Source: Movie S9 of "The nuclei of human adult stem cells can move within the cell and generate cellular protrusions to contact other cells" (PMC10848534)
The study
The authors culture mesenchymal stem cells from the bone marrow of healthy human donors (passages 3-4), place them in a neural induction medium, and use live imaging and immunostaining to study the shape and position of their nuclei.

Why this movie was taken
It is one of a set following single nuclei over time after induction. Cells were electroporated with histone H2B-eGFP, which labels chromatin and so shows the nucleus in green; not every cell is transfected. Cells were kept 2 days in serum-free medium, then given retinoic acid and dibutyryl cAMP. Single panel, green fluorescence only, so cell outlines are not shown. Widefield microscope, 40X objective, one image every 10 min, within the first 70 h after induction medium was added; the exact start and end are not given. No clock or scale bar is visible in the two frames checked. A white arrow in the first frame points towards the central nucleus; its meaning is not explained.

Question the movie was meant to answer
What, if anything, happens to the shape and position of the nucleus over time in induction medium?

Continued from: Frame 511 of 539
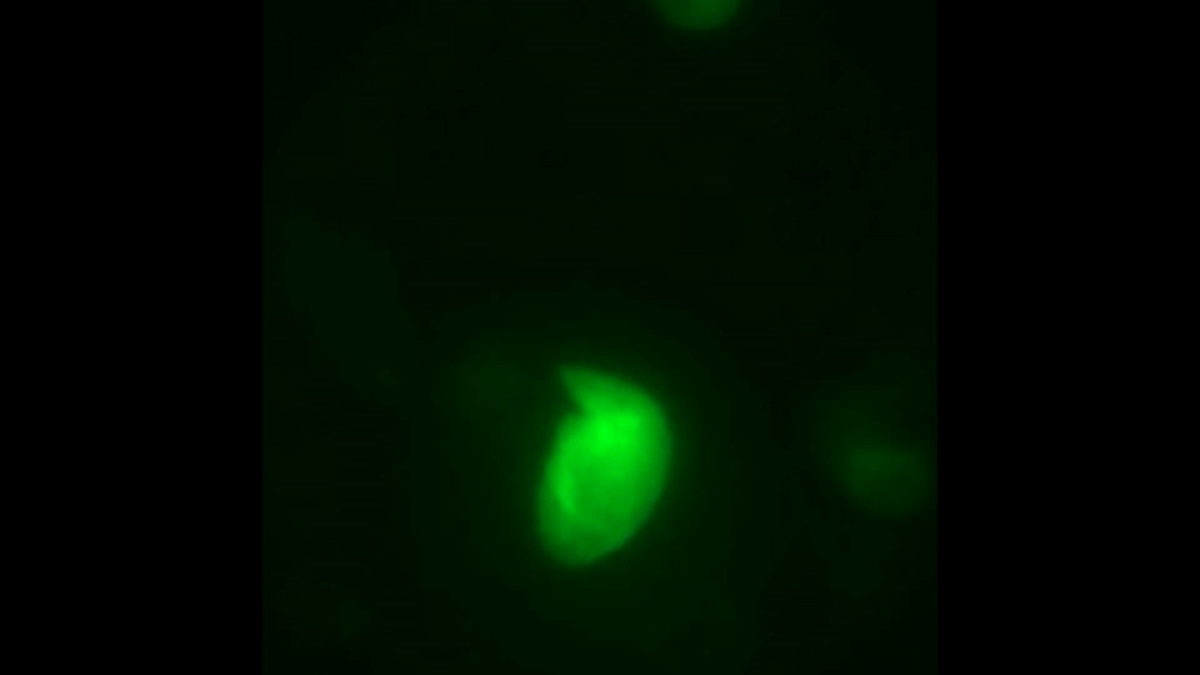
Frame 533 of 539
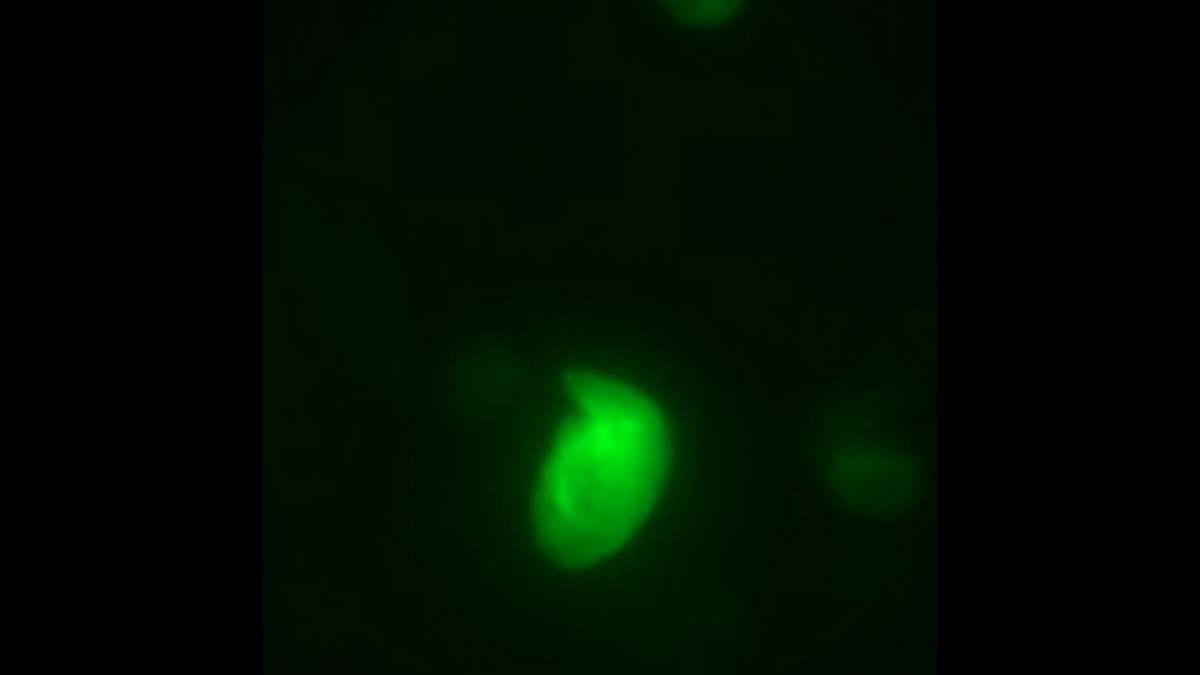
The nucleus slows again and keeps its hooked shape. Over three new images, about 30 min, it shifts only about 2% of its length toward the wide end, a little under half the average pace of the last note. It has paused like this before, so this may be a brief lull rather than a lasting balance of forces. Its outline changes too little to count as remodelling.

The hollow, the H2B-rich region beside it and the flank crease all persist without deepening. This supports a lasting fold in the lamina or an element that stays with the nucleus, though the crease looks slightly fainter, perhaps from focus.

Compared with the starting ellipse, this nucleus is now almost 40% shorter, about a fifth narrower and indented, with half the projected area, after repeatedly folding, lobing and moving while its chromatin stayed uncondensed and in one piece. It therefore changed shape without visible division. In the study's uninduced movie, a labelled nucleus keeps a smooth oval outline and does not shrink over about 10 h. That fits an effect of the medium, but one nucleus of each kind cannot prove it.

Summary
The nucleus behaves as a deformable body whose shape probably reflects cytoskeletal forces, and the shape of its cell, acting on the lamina and chromatin. H2B-eGFP shows only the chromatin side of this balance. The 539 frames repeat 72 distinct images, so at one image per 10 min the movie covers about 12 h.

The nucleus begins as a smooth ellipse. By frame 91 (about 2 h) it shortens, creases and moves toward its narrowing end, probably as it is flattened less. By 159 (3.5 h) it is narrower and ridged. It then reverses direction, bending into a lobe and a longer body by 211 (4.7 h). From 211 to 295 (6.5 h) the lobe shrinks as the body widens, leaving a beak that broadens into a hook by 369 (8.2 h). A second notch opposite the hook appears and vanishes twice (369, about 409), whereas the hollow beside the hook lasts. After compacting by 437 (9.7 h), the hooked nucleus advances largely as a unit and slows by 533. Its chromatin stays uncondensed and in one piece throughout.

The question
The nucleus changes both shape and position, repeatedly. It goes from a smooth ellipse (frame 1) to a folded, narrow form (159), an unequal two-part form (249), and a compact, hooked form (437, 533). Its projected area falls to half. Its centre moves about 0.4 of its starting length one way by 159, then about 0.8 the other way by 533. Neighbours move differently, so drift can explain only part of this.

Position within the cell is partly answered. A very faint body lies in the nucleus's hollow and barely moves from 159 to 295, while the nucleus travels about half its starting length past it. If this is the cell's own cytoplasm, the nucleus moves within the cell; it could instead be an unlabelled neighbour. A dimmer neighbour's nucleus also swings around a faint body. Companion movies with transmitted light show nuclei cupped around rounded cytoplasm and circling inside the cell, and earlier work on these cells reports flat cells rounding up within 12 h of induction while their nuclei move and become finger-shaped, kidney-shaped or lobed (PMC9712539). In the uninduced companion movie a labelled nucleus stays oval and does not shrink. The cell edge is not seen here, so rounding of this cell is inferred.

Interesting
1. The lobe shrinks while the body widens (211–295), its end's share of H2B signal falls from about 22% to 14%, and no fragment remains. Chromatin probably flows through the neck, making lobulation reversible. Fairly sure, though tilt could contribute. Photoactivating H2B in the lobe and imaging in 3D would test whether chromatin crosses.

2. The hollow and its adjoining H2B-rich region last from about 295 to 533, beside the faint body, while other dents come and go. Rounded cytoplasm, a centrosome, a cytoskeletal bundle or a lasting lamina fold could hold it. Sure of the persistence, unsure of the cause. Live labels for membrane, lamin, actin, microtubules and centrosome, with acute depolymerisation of each filament, would separate these.

3. H2B signal per area rises by about a fifth as projected area falls (1–159), although total nuclear signal falls by about a quarter, partly in one step near frame 61 when the whole field dims. New H2B-eGFP is therefore unlikely to explain the brightening. The nucleus may round up at constant volume, or lose volume and pack its chromatin. Confocal stacks for volume and actomyosin inhibition in uninduced cells would distinguish them.

